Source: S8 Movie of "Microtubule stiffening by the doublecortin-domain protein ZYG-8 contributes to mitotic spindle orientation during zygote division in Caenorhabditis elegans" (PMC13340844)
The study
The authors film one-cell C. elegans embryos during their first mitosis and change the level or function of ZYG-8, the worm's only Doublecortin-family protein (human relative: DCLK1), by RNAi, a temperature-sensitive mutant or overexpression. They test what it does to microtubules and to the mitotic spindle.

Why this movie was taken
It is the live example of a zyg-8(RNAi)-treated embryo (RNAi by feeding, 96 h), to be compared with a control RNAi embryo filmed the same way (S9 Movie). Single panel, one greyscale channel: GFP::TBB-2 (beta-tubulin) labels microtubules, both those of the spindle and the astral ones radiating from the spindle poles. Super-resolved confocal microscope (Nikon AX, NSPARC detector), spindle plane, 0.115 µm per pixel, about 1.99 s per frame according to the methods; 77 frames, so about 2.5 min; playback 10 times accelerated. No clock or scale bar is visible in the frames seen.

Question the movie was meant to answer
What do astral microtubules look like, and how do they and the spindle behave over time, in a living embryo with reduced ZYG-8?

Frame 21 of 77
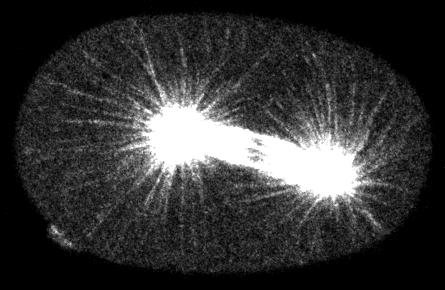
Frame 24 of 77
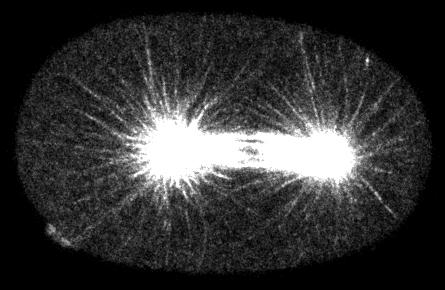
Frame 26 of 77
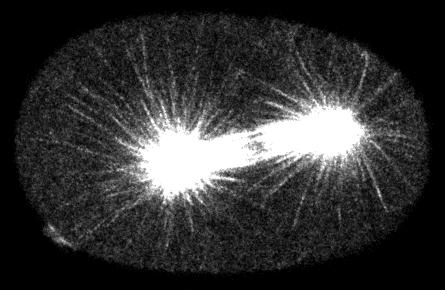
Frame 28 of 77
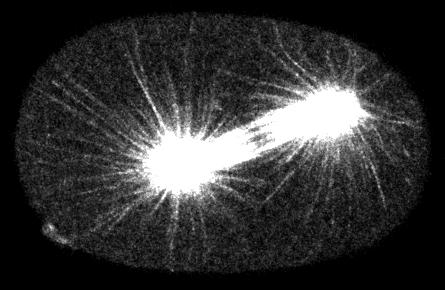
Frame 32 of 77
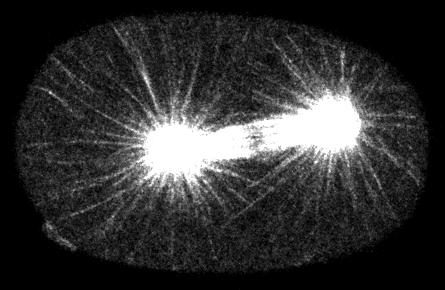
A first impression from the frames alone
The anterior pole turns before the posterior pole at successive swing reversals. Frames: the two poles swing in opposite directions. At the reversals near frames 21-22, 28-30, 37-39 and 46-47, the anterior pole stops or turns roughly 1-3 s before the posterior pole, although it moves less. Established: in wild type the posterior pole usually swings more, because posterior cortical pulling is stronger. Inference: an end passively dragged by the posterior pole should lag or stay in phase. A lead suggests that the anterior aster has its own pulling cycle, that the spindle bends, or that the spindle pivots about a moving point. In the earlier comparison, the anterior sweep was also larger here than in the single control embryo (about 5 versus 1.3 µm).

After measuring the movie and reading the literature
Front spindle pole reverses before the rear pole
In one worm embryo with reduced ZYG-8 the rocking spindle's front end turned before the larger-swinging rear end at six of seven reversals, about two seconds early on average; the cause is untested, and only one of four other embryos showed the same pattern turn by turn.

Two things come first. The tests that would identify a cause (force removed at one pole, midzone cutting, 3D tracking in many embryos) cannot be run on these movies. And the turn-by-turn repeat came out mostly against generality: 1 of 4 other embryos.

During anaphase the zygote's spindle rocks like a see-saw, the posterior pole swinging further. In this zyg-8(RNAi) embryo the anterior pole turned first at 6 of 7 paired reversals, the exception being a small early swing. The first five large turns average 1.09 frames, about 2.2 s; the sixth is insecure. The lead survives changes of threshold, blob size, window, velocity measure and drift correction. The tracker returns no lag on synthetic movies that have none, although those asters were symmetric. Scan timing could add at most about 0.8 s (estimate; scan mode).

It is not shown to be a ZYG-8 effect. The untreated embryo S7 leads at 6 of 6 turns, with lags of 2.3-3.0 frames and weak surrogate support (p 0.07). Against this, control RNAi S9 leads at 2 of 5 with an unstable lag, its anterior pole moving only 1.6 um. Mutant S5 leads at 1 of 3. Mutant S6 leads at 2 of 4 despite a large overall lag, and its posterior aster leaves focus. The matched comparison therefore cannot be made.

The first reader argued that a dragged end should lag or stay in phase. That does not follow: an end carried the opposite way and recentred by a spring leads exact antiphase (derived here). Published times of 8-15 s (PMC5071606) predict about 2-3 s, near the measurement, but come from control metaphase. Against this account, the direct fit gives a weaker spring (1-1.5 s), the fitted spring differs widely between embryos, and the fit is poor in S9 and S7. The anterior swing also seems too large for drag alone, so active anterior pulling is likely. Bending is small, SD 0.22 um. The lead is seen; mechanism is inferred.

The source figures viewed (1 and 8) and text passages give amplitude and frequency per pole, including the larger anterior swing, but no phase. S9 Fig was not offered. The nearest paper opened, PMC5794175, describes out-of-phase rocking larger at the posterior; the measured lead is what is left as new, and its unseen figure may already contain one. The authors' 32 frame/s recordings of spindle poles could settle how common the lead is.

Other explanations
1. Independent anterior force cycle with coupled poles, about 30%. For: large anterior sweep; variable lag between embryos. Against: no force is measured, and Fig 1D shows mean anterior frequency slightly below posterior, whereas the naturally faster oscillator usually leads (established theory).
2. Chance phase drift between two partly independent swings in one embryo, about 10%. For: 2 of 5 in S9, 1 of 3 in S5 and 2 of 4 in S6. Against: surrogate p about 0.003 in S8 (this tests correlation at any lag, not the sign of the lead), and a steady sign over six turns.
3. Spindle bending, under 5% as main cause. For: mid-spindle offset correlates with angle (r -0.68). Against: offset SD 0.22 um, range -0.38 to 0.51 um.
4. Point-scan timing, under 5%. Galvano scan (Table 2), direction unknown; I estimate at most about 0.8 s.
5. Saturated or lopsided aster bias, or drift, under 5%. Against: thresholds, blob scale, drift subtraction. Lopsided asters were not simulated.
6. Out-of-plane or rotating swing plane: not excluded; single focal plane.

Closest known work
Nearest: PMC5794175 (opened at passages): regular out-of-phase transverse oscillations, always larger at the posterior centrosome; plots both poles. Left as new: a measured anterior lead over exact antiphase in one zyg-8(RNAi) embryo. Its figure, which could show such a lead, was not visible to me.
PMC5071606 (passages): tracks both centrosomes, gives spring and drag; metaphase, no pole-to-pole phase found.
PMC3998942 (passages): plots both tracks by DIC; no lag found.
PMC13712525 and PMC13277819 (passages): score spindle angle, which hides any lag.
PMC11297845 (passages): antiphase between upper and lower force generators, not poles.
From memory, not checked: Pecreaux 2006, Grill 2005, Riche 2013.

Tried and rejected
- Locating asters by converging astral fibres failed (about 14 px y scatter).
- Scan direction could not be read from nearly isotropic noise.
- A ZYG-8 effect on the lead was rejected: the untreated S7 leads at 6 of 6, while mutants S5 and S6 are mixed.
- My first draft counted S6 as a clear repeat. That was wrong: two of its four turns are not leads, its posterior aster leaves focus, and its lag falls from 3.8 to 2.6 and 1.7 frames in halves.
- The recentring model as a general account was rejected: poor R2 in S9 and S7, inconsistent k.
- S5 second half gives no correlation (r -0.1).

